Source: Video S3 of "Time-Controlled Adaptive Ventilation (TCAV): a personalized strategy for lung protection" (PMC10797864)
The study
The authors review how the air spaces of injured lungs open and close during mechanical ventilation, and how airway pressure and time should be considered when setting a ventilator. In ARDS, fluid leaks into the air spaces and surfactant is impaired.

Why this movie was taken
It shows the lung surface of a rat ARDS model. The lung is at atmospheric pressure, then an airway pressure is applied over an extended inspiratory time. Single view, natural-looking colour, no fluorescent marker mentioned. Per the caption, spherical objects with bright borders are subpleural alveoli; consolidated red areas are atelectasis (collapsed, airless tissue). The printed clock appears to read hours;minutes;seconds;video frames, from 00;00;00;00 to 00;00;40;15 (about 40.5 s). The pressure value, when it is applied, the scale, and whether the lung is in the animal or excised are not stated.

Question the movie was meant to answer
How does the subpleural tissue behave over time when an airway pressure is applied and held?

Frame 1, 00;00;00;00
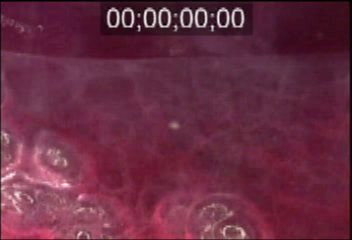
The subpleural lung of this injured rat is mostly airless. Alveoli are thin-walled sacs where gas and blood meet across an epithelium and capillary endothelium, and neighbouring sacs share walls, so each one tethers the next. Normally type II cells secrete surfactant, which lowers surface tension at the air-liquid lining and keeps sacs open at low pressure. In ARDS the leaky barrier lets protein-rich fluid in and surfactant fails, so sacs flood or collapse and their small airways can seal with liquid.

Most of the tissue here is dark, uniform and blood-rich, as expected of atelectasis: without air, there are few air-tissue interfaces to scatter light and mark out alveoli. Faint lines cross it, probably the walls of collapsed or flooded sacs. Only a few alveoli, clustered along one side of the field, have the bright borders of air-filled spaces, so aeration is patchy even between close neighbours.

The experiment will apply and hold an airway pressure. Sealed airways need a threshold pressure to open, and viscous liquid takes time to move, so the test is whether closed units open at once or keep opening during the hold. The lung is presumably still at atmospheric pressure, although this frame cannot confirm it.

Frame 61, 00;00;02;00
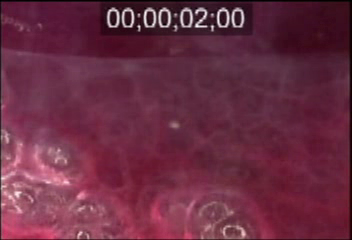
For about 1.7 s the lung holds still, then its surface begins to move just before the clock reaches 2 s. Between 1;21 and 2;00 the isolated air-filled alveolus, the main cluster beside it and the faint edge of the lung all travel together toward that edge, by only a few percent of an alveolus's width. Because the aerated units and the lung edge move alike and keep their outlines, this is mostly displacement of the whole surface and not yet stretch of individual alveoli. It could be the first effect of inflation elsewhere in the lung, or a movement of the preparation; the frames cannot separate these.

No collapsed unit has opened: the atelectatic tissue stays dark and blood-rich, and no new bright-bordered alveolus appears. If pressure is already acting, it has not yet overcome the liquid seals and surface tension that keep these units shut, or the liquid in their airways has not had time to move.

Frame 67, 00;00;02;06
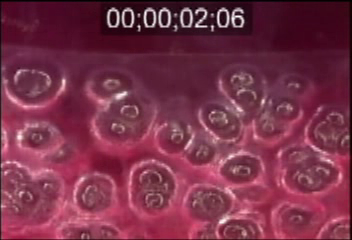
The lung is now clearly inflated at its surface, and many collapsed or flooded subpleural units appear to fill with gas almost at once. Within about 0.1 s of 2;00, bright-bordered alveoli occupy tissue that was nearly all airless. The surface has shifted so much in that step that I cannot match the earlier landmarks, so some newcomers may have slid into view already open. The group that made these recordings describes 40 cmH2O held for 40 s, with alveoli starting to recruit about 2 s after pressure is applied (PMC10380509). The clip shows no pressure trace, so this moment marks when units open and need not be when pressure rose.

The next 0.1 s gives firmer evidence of recruitment: most alveoli hold their place and size, while at the upper margin of the aerated zone one enlarges, a neighbour fills beside a paired unit, and another small one emerges. Such staggered opening beside stable neighbours fits liquid seals giving way at different threshold pressures. One ruptured airway seal can feed several alveoli, and stretched shared walls probably help pull neighbours open.

Blood-rich, airless tissue persists between the open alveoli and beyond that margin, so recruitment is fast but incomplete.

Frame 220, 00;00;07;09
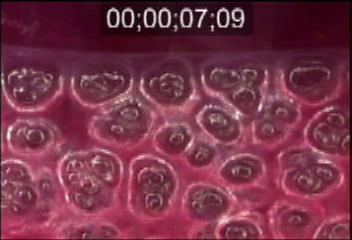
Recruitment continues as inflation is sustained, but it becomes local and sequential. In the first second, three partly filled alveoli enlarge sharply, two along the upper margin and one deeper in the aerated zone. Next, the paired unit in the marginal row widens slowly from about 3 s, then snaps out sideways at about 3.9 s. The airless gap beside it begins to fill at that same moment: it shows a faint air space just before 4 s, is a bright-bordered alveolus by 4.4 s and is broad by 5.6 s, then barely changes. A lone alveolus one row below also gains a second compartment from about 3.9 s.

Neighbours opening together suggest a small cascade. Probably a liquid plug in a shared feeding airway moved and thinned slowly before rupturing, after which gas displaced fluid from several spaces; the widening neighbour may also have pulled the gap open through shared tissue. In network models, units likewise open in avalanches once an upstream seal yields (PMC4614491).

These events begin as the surface moves slightly toward the lung margin for about 0.6 s, so a brief rise in pressure or stretch may have triggered them. Blood-rich tissue between alveoli remains airless, so some units have higher thresholds, longer delays or no open path to gas.

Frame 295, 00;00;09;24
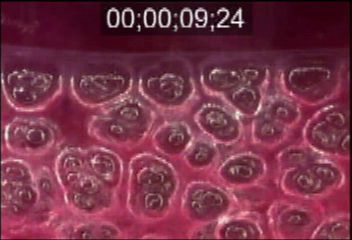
Most of the lung surface has reached a near-plateau: over these 2.5 s no separate collapsed unit clearly opens, and the alveoli that already hold gas stay open. The late-filling alveolus at the upper margin keeps its size, so once gas entered it, this pressure was enough to hold it. Known lung mechanics fits this: opening a liquid-sealed unit usually takes more pressure than keeping it open, because the sharply curved meniscus has gone and neighbours pull outward on the shared walls.

The surface is not still, however. Near 8 s it shifts slightly toward the lung margin, stays there for about 0.6 s and returns, as it did near 4 and 6 s. This regular 2 s rhythm resembles ventilator or breathing cycles, although its source is not shown. The large multi-lobed unit responds most: its upper wall pushes into airless tissue with the pulse, falls partly back, and ends a little ahead. Gas may be working forward against fluid or stuck walls there in small steps.

Elsewhere the open alveoli barely grow, and the blood-rich tissue between them stays airless. Plugs could still be moving unseen in the feeding airways.

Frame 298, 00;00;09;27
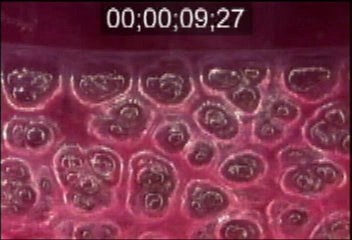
The lung surface makes another of its regular 2 s movements within about 0.1 s, with no clear new recruitment. The alveoli and the faint edge of the lung shift together toward the margin. Glints on the marginal alveoli stay put, but their lower walls travel with the rest. The shift is slightly larger near the margin than in deeper tissue, which leaves the patch stretched across the rows by only about 0.4%. Because neighbours share walls, a small pressure pulse, volume gained out of view or whole-lung motion could each carry the patch this way; the timing, like that near 4, 6 and 8 s, favours a rhythmic driver such as a ventilator or breathing cycle.

The upper wall of the large multi-lobed unit again advances more than its surroundings. A few air spaces become slightly better defined, including the second compartment of the lone alveolus below the margin and a rounded alveolus deeper in the tissue. This might reflect gas displacing a little more fluid, but their outer walls barely widen, so it is not convincing inflation. The blood-rich tissue between alveoli remains airless, and every open alveolus stays open.

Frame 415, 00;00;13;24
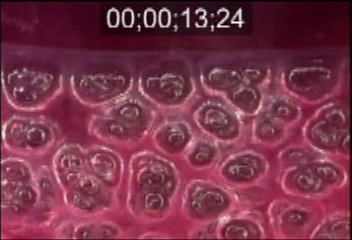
The lung holds its partly open state for almost 4 s more: no airless unit clearly opens, no open alveolus closes, and most alveolar outlines keep their size. The tissue shift at the start of this interval reverses after about 0.6 s, then repeats near 12 s and reverses again. It is therefore a rhythm with a 2 s period and not a settling step. A ventilator cycle, a breathing effort or another regular mechanical source could drive it; no pressure trace is shown.

The pulses leave little behind. Even the large multi-lobed unit, whose upper wall rises with each one, returns almost to where it was between them, so its gain is small. The three-lobed air space at the upper margin only brightens slightly along its lower wall, which could be a change in surface angle or liquid film and is not evidence of inflation.

The open alveoli are probably near a balance, with gas pressure and tethering by shared walls offsetting tissue recoil and surface tension. The blood-rich tissue between them remains airless. Its units may need more pressure than is applied, or their liquid plugs may still be creeping out of sight; a quiet surface cannot separate these.

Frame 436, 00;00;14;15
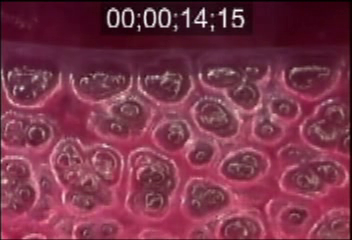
The injured lung now trades air between neighbours: one space advances while others narrow. Between 13;24 and 13;27 the next 2 s pulse shifts the whole surface, lung edge included, toward the margin. In that step two small lobes that had shared one outline, beside the marginal three-lobed unit, become two separate alveoli with pale, airless tissue between them. The faint air space above the two-lobed alveolus deeper in the tissue also loses much of its bright border. Gas leaving, fluid filling the shared part or neighbours compressing it could each do this. Surface tilt could contribute, and because much picture detail renews in the same step, the true speed is uncertain; but the separation persists as the surface returns.

Meanwhile the upper wall of the large multi-lobed unit pushes into airless tissue by about a fifth of a marginal alveolus's width during the 0.6 s pulse, then falls only partly back. That exceeds the movement of the surrounding sheet, so it is local expansion: gas displacing viscous fluid, or stuck walls peeling apart. An oval alveolus deeper in the tissue also broadens modestly. No separate airless unit clearly opens, so recruitment and local loss now run side by side.

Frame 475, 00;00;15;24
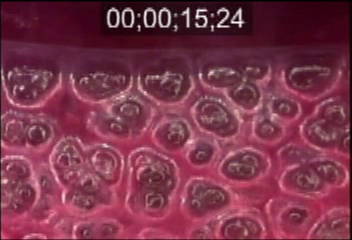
The lung rests between two of its regular pulses: for 1.3 s the surface hardly moves, no airless unit opens and no open alveolus closes. The large multi-lobed unit sinks back a little as the last pulse ends, then keeps most of its gain, and the oval alveolus that had widened does not shrink back. The two small lobes that had parted beside the marginal row stay separate, so that local loss was not a passing effect of the pulse. The glints in the marginal alveoli flicker briefly but return, so they do not indicate movement of the liquid lining.

Stillness between pulses suggests that this patch changes mainly when it is briefly pushed or stretched, and that gas, once admitted, is held by pressure and shared walls until the next pulse. The blood-rich tissue between alveoli therefore probably remains sealed, flooded or collapsed at this pressure.

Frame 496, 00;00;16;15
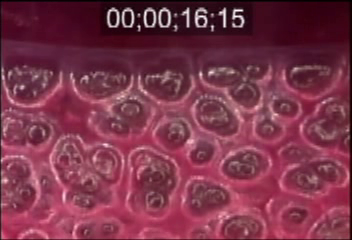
The injured lung goes through one complete pulse and comes out almost unchanged. The surface and the lung edge shift toward the margin at 15;27, stay there for about 0.6 s, and return by 16;15, leaving well under a tenth of an alveolus's width of net drift. Because the edge travels too, this is mostly displacement of the whole sheet. The upper wall of the large multi-lobed unit swells further than its neighbours during the pulse and falls back to finish only slightly ahead, which fits gas inching forward against fluid or stuck walls.

At the deepest edge of the view, the border of an alveolus that was faintly visible before becomes clearer from about 16;03. It has probably been carried a little further into view by its tethered neighbours, although gas filling it from a newly opened airway cannot be excluded, since most of it lies out of sight.

No airless unit within view clearly opens, and no open alveolus closes. A bright spot beside the paired unit comes with the pulse and goes as it ends, so it probably reports a brief change in surface angle and not fluid clearance.

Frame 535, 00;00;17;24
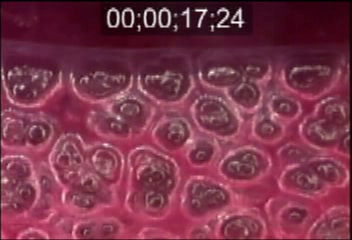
The injured lung rests between pulses for another 1.3 s. No airless unit opens, none of the open alveoli closes, and the surface stays within what can be resolved. The large multi-lobed unit keeps the ground it has gained, which is now about a third of a marginal alveolus's width since the first few seconds of the hold. Holding the pressure is therefore still adding some air here, but by enlarging a space already connected to gas and not by opening separate units.

The small, faint air space above the two-lobed alveolus deeper in the tissue does not visibly enlarge. It may be partly liquid-filled or may lie mostly below the pleural surface. Blood-rich tissue between open units remains airless some 15 s after the rapid opening; longer delays, or thresholds above this pressure, both remain possible.

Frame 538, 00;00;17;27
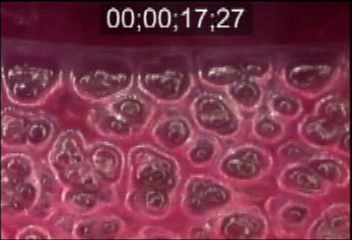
The next regular pulse reaches the lung surface, about 15 s into the hold, without visible recruitment. Over these three video frames the marginal row's lower walls, the deeper alveoli and the lung edge itself all shift toward the margin by a few percent of an alveolus's width. Marginal glints stay put, but the tissue beneath them does not. Since the edge moves with the alveoli, the patch is not being compressed against it. It is instead stretched by a fraction of a percent across the rows, which fits a small pressure pulse or a pull from tissue out of view. The same movement has come every 2 s, so it is rhythmic and its direction alone is no evidence of lasting wall creep.

The upper wall of the large multi-lobed unit rises more than its surroundings, so this lobe again yields more readily than its neighbours. More of the alveolus at the deepest edge comes into sight. Blood-rich tissue between open units stays airless, and no open alveolus closes.

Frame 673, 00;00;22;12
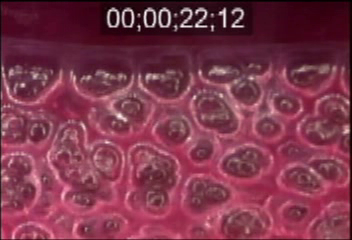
The injured lung is still gaining a little air some 20 s into the hold, in small steps paced by the 2 s pulses. At each pulse, near 18, 20 and 22 s, the upper wall of the large multi-lobed unit pushes toward the lung margin and then falls only partly back, so it ends each rest about 7% of a marginal alveolus's width farther into airless tissue. This behaves like a ratchet: a brief push moves gas against fluid or stuck walls, and some of the gain is kept. Its lower lobe stays in place, so this is expansion beyond the shift of the sheet; its position at 22;12 is a pulse peak and overstates the lasting gain.

Near the top of the 18 s pulse, at about 18;09 to 18;15, the border of another alveolus appears in the marginal row at the edge of the view and persists, while the upper lobe of the unit below it becomes better outlined. Neighbours do not shift with it, so a unit mostly out of view may have opened late or enlarged. An alveolus at the deepest edge also broadens modestly. Blood-rich tissue between open units remains airless.

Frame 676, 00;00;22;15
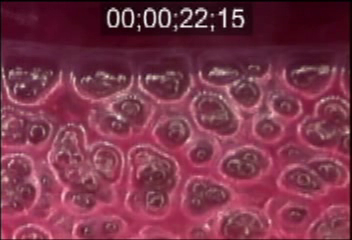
The lung surface falls back as the current pulse ends, with no clear recruitment or closure. Within about 0.1 s the alveoli and the lung edge move slightly away from the margin together, keeping their shape and spacing, so this patch is carried as a tethered sheet and is not losing air. The return comes about 0.6 s after the surface rose, just as in earlier cycles, which fits the falling phase of a small pressure or breathing cycle, or rhythmic motion of the whole lung.

The upper wall of the large multi-lobed unit retreats more than its neighbours while its lower lobe barely moves. Part of its lengthening was therefore elastic and followed the pulse, but it does not return to where it stood before the pulse, so some gas gain is kept. Open alveoli stay air-filled, and the blood-rich tissue between them remains airless.

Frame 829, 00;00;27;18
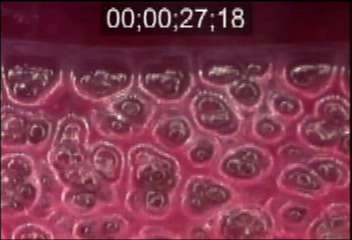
One air space is still gaining volume about 25 s into the hold, while most of the lung surface around it stays at plateau. The upper lobe of the large multi-lobed unit lengthens toward the lung margin into tissue that had looked airless. It does so in two bursts, about 23;24 to 24;15 and 25;24 to 26;15, each with one of the regular 2 s pulses: its upper wall advances, falls partly back as the pulse ends, and then holds. Each cycle leaves it farther ahead, while its lower lobes and neighbours only ride the common shift, so this is local expansion.

The lobe advances with little widening, which fits gas pushing viscous fluid out of a flooded space or peeling apart a collapsed one. A brief extra push would move the gas front or stretch the opening, and fluid or adhesion would stop it springing fully back. The part-visible alveolus at the deepest edge broadens slightly too. No separate airless unit clearly opens, so time under pressure, helped by these pulses, is now mainly enlarging air spaces already connected to gas.

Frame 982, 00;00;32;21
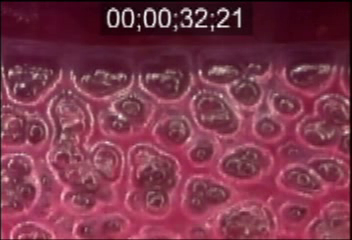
The injured lung now recruits a sizeable patch abruptly, about 26 s into the hold. Between 27;24 and 28;15 the upper lobe of the large multi-lobed unit lengthens by about a third of a marginal alveolus's width and widens into airless tissue, nearly reaching the marginal row. The opening takes about 0.6 s and coincides with one of the regular pulses. Unlike earlier advances, it does not fall back when the pulse ends, and the lobe then creeps only slightly farther.

The surface shift in this pulse is no larger than before, so an unusually strong push is unlikely. More probably the gas front, carried forward step by step, reached a narrow point that a routine pulse could now pass. Beyond it the meniscus would flatten and resist less, so the same pressure could fill the next space quickly, probably another alveolus sharing this air path.

Neighbours are hardly displaced, so gas probably took over flooded or collapsed space, with fluid moving elsewhere or the surface bulging slightly. Other blood-rich tissue stays airless, and no open alveolus clearly closes.

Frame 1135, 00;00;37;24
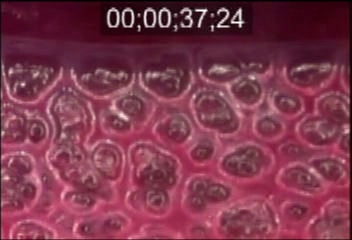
The injured lung holds its partly recruited state for another 5 s, and the lobe that opened abruptly near 28 s keeps its new volume. It neither drains back nor spreads much further, even though two more pulses pass through the tissue, so the held pressure is enough to keep this space open. The gas front has probably met another barrier, such as a second liquid seal or a wall that needs more pressure to peel away.

The surface lies slightly further toward the lung margin at 37;24 because the next pulse is just beginning. Between pulses the sheet has drifted very little, so residual creep is small. The streak between the paired lobes brightens with the pulses and fades between them, which points to a brief change in surface angle and not to fluid clearing.

Blood-rich tissue between open units remains airless after about 35 s, and no open alveolus clearly closes. Recruitment in this lobe came as small pulse-paced steps and then one jump, so further delayed openings cannot be excluded.

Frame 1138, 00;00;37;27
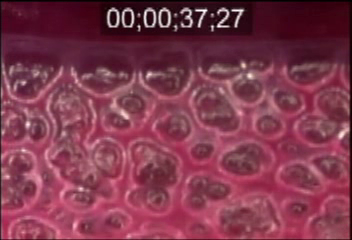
Another regular pulse carries the injured lung's surface toward the margin about 35 s into the hold, with no visible recruitment. Over these three video frames the marginal walls, the deeper alveoli and the lung edge move together by similar amounts. With the first part of the step just before, the shift is about twice the usual size, so this pulse or an added movement of the whole lung is larger than most. Uniform motion that includes the lung edge fits displacement of the sheet better than stretch of alveolar walls. The borders also soften across the whole field, so finer changes in the liquid lining cannot be judged here.

The late-opened lobe of the multi-lobed unit stays gas-filled without a clear size change. The small faint air space on the marginal side of the two-lobed alveolus moves with its neighbours and does not fill. Blood-rich tissue remains airless, and no open alveolus clearly closes.

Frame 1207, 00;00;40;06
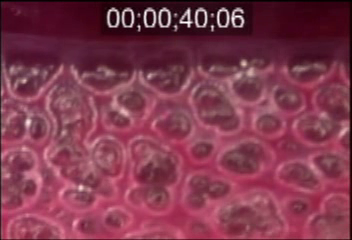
The injured lung keeps its partly recruited state for about 2 s while its surface falls back near 38;15, then moves toward the lung margin again between 39;24 and 40;06. This second step arrives on the same 2 s rhythm as the others. The marginal row's lower walls, the paired unit and the deeper alveoli travel together as a tethered sheet with almost no stretch, so it is rhythmic displacement and not new filling. No airless unit clearly opens.

The lobed air space at the deep edge looks a little broader, but softer detail and more of it entering view make inflation uncertain. The late-opened lobe of the multi-lobed unit stays gas-filled.

Blood-rich tissue between open units remains airless nearly 38 s after the rapid opening. In this field most units opened almost at once and time added a few more, while some small spaces narrowed. Units still closed probably need higher pressure, longer, or a clear path to gas.

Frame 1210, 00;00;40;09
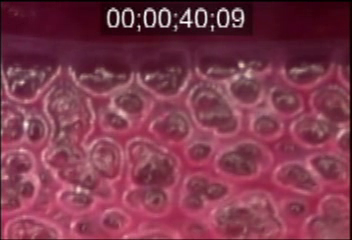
The injured lung slides as one piece within about 0.1 s, without recruitment or closure. The marginal row, the paired unit and the deep lobed alveoli all travel by similar amounts along the lung margin and nearly as far away from it, keeping their sizes and spacing. The movement away from the margin cancels the last pulse and may be its normal return, slightly early. The sideways part is much larger than in earlier pulses, so whole-lung or camera motion has probably been added. The start of a pressure release is possible, but no alveolus shrinks to support it.

The late-opened lobe of the multi-lobed unit keeps its width and stays gas-filled, and the blood-rich tissue around it remains airless. The partly recruited state is therefore intact near the end of the recording.

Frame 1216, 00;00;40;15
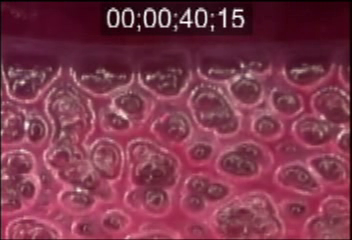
The injured lung ends the recording still partly recruited: over these last 0.2 s no airless unit opens, none of the open alveoli closes, and neighbouring alveoli keep their sizes and spacing. About a third of the sideways slide reverses, while the surface settles very slightly farther from the margin. Alveolar borders and the glints inside them look crisper, but because this happens across the whole field while the alveoli keep their sizes, it is probably picture detail recovering and not a change in wall tension or liquid lining.

The lack of shrinkage makes a pressure release less likely, though so short an interval cannot exclude its very start.

The late-opened lobe remains gas-filled beside blood-rich, airless tissue. The small faint air space on the marginal side of the two-lobed alveolus is now barely visible, so it lost definition during the hold instead of filling. Most opened units thus stay stable under the held pressure, while about 38 s of it has left others closed or smaller. Whether the open ones would survive deflation is not shown.

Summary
Alveoli share walls, so each tethers its neighbours. Surfactant normally keeps them open; in ARDS, leaked fluid and failing surfactant let them flood, collapse or become sealed behind liquid. At 0 s almost all of this rat's subpleural tissue was airless. Just after 2 s many gas-filled alveoli appeared within about 0.1 s, although some may have slid into view. At about 3.9 s a marginal unit snapped wider and the gap beside it began to fill, becoming broad by 5.6 s. From then on the surface, lung edge included, pulsed toward the margin every 2 s for about 0.6 s. The upper lobe of a multi-lobed unit crept into airless tissue from about 4 s, mostly in steps with these pulses, then jumped open between 27;24 and 28;15 and stayed open. Other spaces lost ground: at 13;27 two lobes with a shared outline became separate, and a faint space beside the two-lobed alveolus slowly disappeared. Much blood-rich tissue remained airless.

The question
The movie answers partly. Subpleural tissue opens in a fast phase (2;00 to 2;06) and then in sparse, delayed events during the hold (the marginal units near 3.9 to 5.6 s, the lobe by 28;15). Frames 9;27, 17;24 and 32;21 show the lobe's growth; 40;15 shows it retained beside airless tissue. A companion clip of an excised lung follows the same two-phase course, with dark patches still turning pink late in the hold. The same group describes 40 cmH2O held for 40 s, about 2 s of delay, then recruitment without further pressure increase (PMC10380509). Time therefore adds recruitment, but incompletely and with some local loss. This clip alone cannot separate time from pressure: it has no pressure trace, and the 2 s pulses mean that the load on the tissue may not have been strictly constant. It shows one surface field and no deflation, so deeper recruitment and lasting stability remain unknown.

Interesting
1. A pulse-paced ratchet. With each 2 s pulse the lobe pushed into airless tissue, fell partly back and usually kept a small gain; the final jump fell within a pulse no stronger than the rest. A gas front may have been worked past a fluid-filled or stuck narrow point. Very sure of the timing, unsure of the pulse's source; ventilator cycles or breathing efforts would fit. Test: record airway pressure, and compare a truly constant hold with one carrying small pulses.

2. Small spaces shrink as some large ones grow. The faint space beside the two-lobed alveolus nearly vanishes and a small round one narrows, while the multi-lobed and deep-edge units enlarge, the latter partly by entering view. Gas or liquid may move between units, or expanding neighbours may compress them. Moderately sure; surface tilt could contribute. Test: three-dimensional optical coherence tomography of individual volumes, with and without added surfactant.

3. Shared air spaces divide. Two lobes near the margin separate at 13;27, the two-lobed alveolus divides more clearly, and a deeper unit shows three separate lobes by 40;15. Fluid filling the common duct, liquid bridges or a changed viewing angle could explain this. Fairly sure of the change, low confidence in the cause. Test: confocal imaging of labelled walls and fluid.

